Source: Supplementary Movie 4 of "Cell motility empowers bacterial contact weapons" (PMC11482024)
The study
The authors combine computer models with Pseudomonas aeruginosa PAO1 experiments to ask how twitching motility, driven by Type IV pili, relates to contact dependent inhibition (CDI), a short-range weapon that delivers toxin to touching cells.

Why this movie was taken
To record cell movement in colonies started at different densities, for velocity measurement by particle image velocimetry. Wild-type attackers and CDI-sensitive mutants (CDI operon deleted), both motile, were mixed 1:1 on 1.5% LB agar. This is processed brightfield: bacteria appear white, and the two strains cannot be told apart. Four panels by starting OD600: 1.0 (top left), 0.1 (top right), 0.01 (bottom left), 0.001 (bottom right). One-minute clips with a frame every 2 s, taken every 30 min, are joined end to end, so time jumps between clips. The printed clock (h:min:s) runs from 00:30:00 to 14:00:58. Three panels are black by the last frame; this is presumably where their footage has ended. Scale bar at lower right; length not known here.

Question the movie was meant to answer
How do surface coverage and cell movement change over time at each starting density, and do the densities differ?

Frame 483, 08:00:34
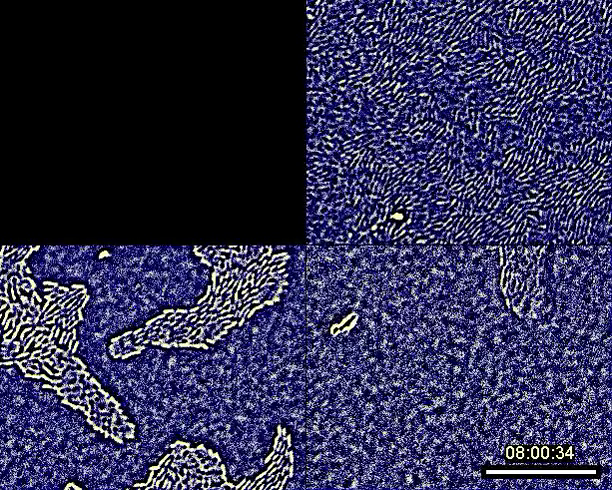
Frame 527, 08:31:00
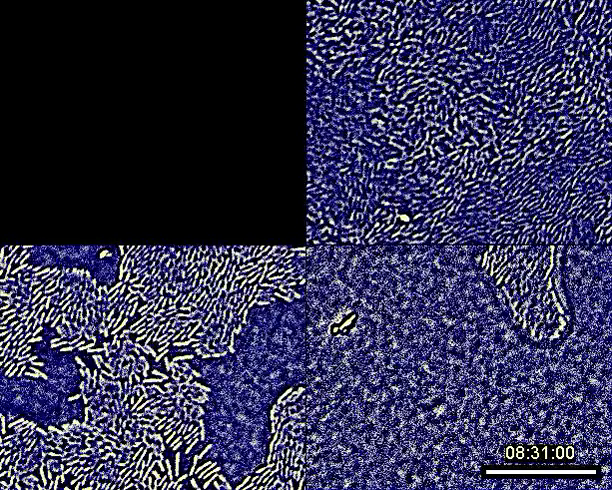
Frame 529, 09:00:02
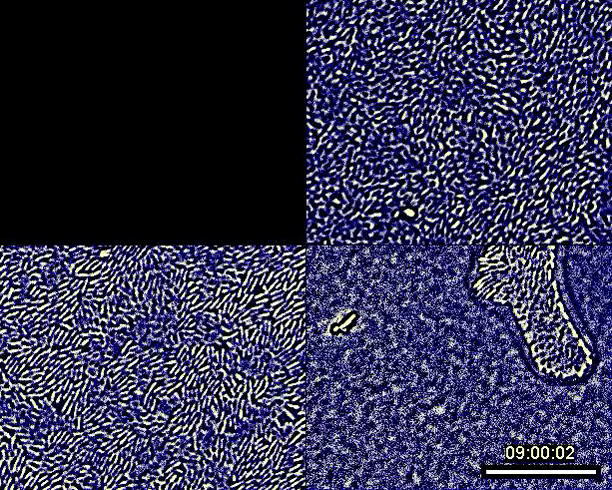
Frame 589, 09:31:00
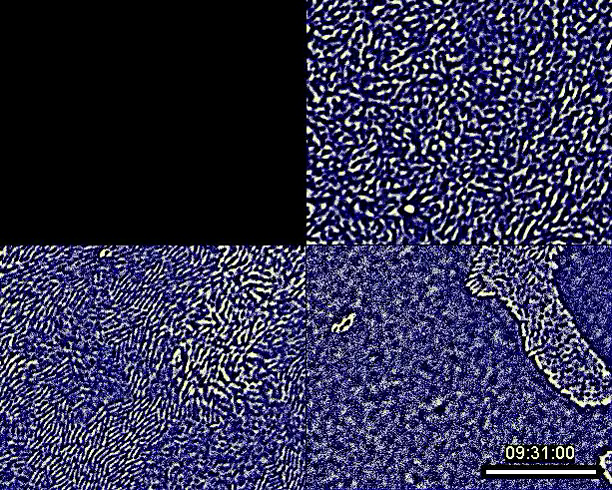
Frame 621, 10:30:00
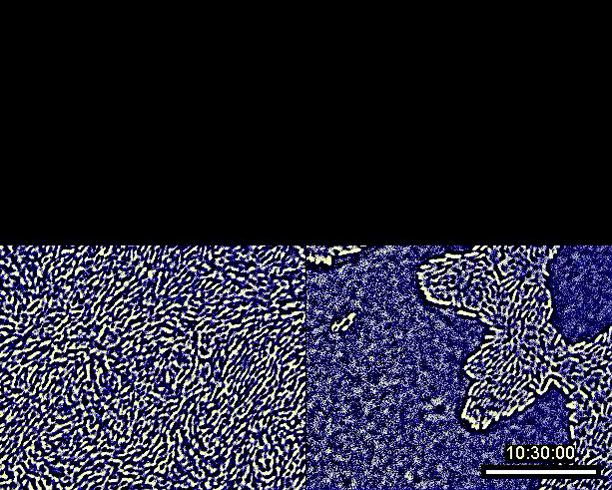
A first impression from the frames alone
Bare agar looks different on the side where the crowd later breaks loose, perhaps a wetted zone. Seen: within the same frames from about 08:31 to 10:30, the bare pocket between the large group and the outer edge is smoother, with weaker speckle, than the open agar on the other side. At 11:00:34, gaps among the loose rods near the outer edge are smooth, while the remaining bare bay is strongly speckled with a sharp margin. The loose rods appear on the side where the smooth pocket had been. Inference: converging groups may join their water films, or spread a surfactant such as rhamnolipid, so that agar wets before cells cross it. Wetting would then be a local trigger for loosening. The main rival is image processing: local contrast normalisation would suppress speckle close to many bright cells.

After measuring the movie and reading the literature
Smoother agar is probably a display artefact
Bare agar hemmed in by bacteria looks smoother in this movie because display contrast is turned down there: camera noise fades by about the same factor as the agar's own marks, and the same marks are still present.

What could not be tested comes first: the raw frames and display code were unavailable, and the link between smooth agar and loosening rests on one event at one site. The display operation is therefore inferred.

The first reader saw that bare agar enclosed by converging groups looks smoother than open agar, and suggested that it is wetted before cells break loose. The visual difference exists but starts later than reported. Speckle in the upper right pocket falls about 5% at 08:30 and 27% by 10:30, while open agar stays constant. The contrast at 11:00 between gaps and bay is small (39 vs 42).

Each clip images the same agar repeatedly, so speckle can be split into fixed marks (agar) and grain that changes every frame (mostly camera noise). A wet film could mute the marks; it should not mute the camera. At 10:30 both are multiplied by 0.73 in the pocket, their ratio unchanged (0.99 [0.87-1.14]). Across 6 of 6 dimmed patches in this panel the median ratio change is 1.02, and 1.03 across 7 in the OD 0.01 panel. Artificially muting only the marks is easily detected (0.61 to 0.40). The marks keep their pattern as well as in open agar (r 0.88 and 0.86). Noise drops equally at fine and coarse scales, which argues against compression.

Some measurements lean the other way. At 10:00, 2 of 5 dimmed patches had ratios slightly below the reference range, though another was well above it. The 09:00 ratio was 0.92, in a clip where focus had inverted the agar pattern and unchanged patches also read 0.91. Gain tracked visible cell fraction only weakly, and CLAHE simulations were too weak. Local SD normalisation with 30-40 px windows did reproduce the size (0.64-0.84), provided cell contrast was moderate to high and a neighbour lay to the right. Fig. 2C, apparently the same field, shows such a neighbour outside the crop.

So a display gain change is well supported; local contrast normalisation is its likeliest cause. A small real loss of agar contrast beneath it is not excluded.

The paper does not plot or discuss agar texture in the text passages, Figs 2-4, S7, S9 or S10 examined. Movies S3 and S5 cannot test it. Surface wetting does affect twitching elsewhere (PMC11423576), but nothing here bears on it. Raw frames analysed the same way would settle the matter.

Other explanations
Wetting or surfactant film changing the agar's look (about 3%): for, it appears between converging groups, and a few patches lean that way (above). Against, it cannot lower camera noise by 27%, the static/noise ratio is unchanged at 10:30, and the marks persist. Intervals still allow a small true loss of marks (lower bound 0.87).
Other gain or brightness effects of processing, e.g. division by a locally different background, or an unrecorded display step (about 7%): same conclusion for biology, different operation. Not testable without raw frames.
Defocus (about 1%): focus does change between clips (agar pattern inverts 08:00 to 08:30, r -0.86), but defocus does not lower camera noise and open agar is unchanged.
Video compression (about 1%): predicts preferential loss of fine noise; the bands fall equally.
Smoothness predicting loosening: one event at one site, so no test is possible. Enclosure by cells could produce both.

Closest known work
PMC11482024 (opened in passages): same movie; reports motility peaking at confluency; no agar-texture or wetting analysis. PMC11423576 (opened in passages) is nearest to the proposed biology: detergents and hydrophilic surfaces promote twitching, including P. aeruginosa; differs in being plastic/glass interfaces with added agents, no film between rafts. PMC4613199 (opened in passages): biosurfactant film flow in B. subtilis swarms measured with beads; different species and flagellar motility. PMC8533327 (abstract only): rhamnolipids in P. aeruginosa swarming. A check found only general CLAHE/brightfield-artefact papers (abstracts). Left as new: nothing biological.

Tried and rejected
First synthetic normalisation used a bad cell mask (33% cells in 'open' area); redone in a check. Right-hand distance profile at 10:30 contaminated by moving cells. Clips 08:30 and 09:00 failed to match the 08:00 pattern (r 0.16-0.38) because refocusing inverted it. Gap statistics in a check for OD 1.0 and 0.1 include cells in some clips and are not used. CLAHE did not reproduce the effect size. The OD 0.1 between-clip jump (36.6 to 29.7) used a patch not checked to be cell-free, so it is not used as evidence.

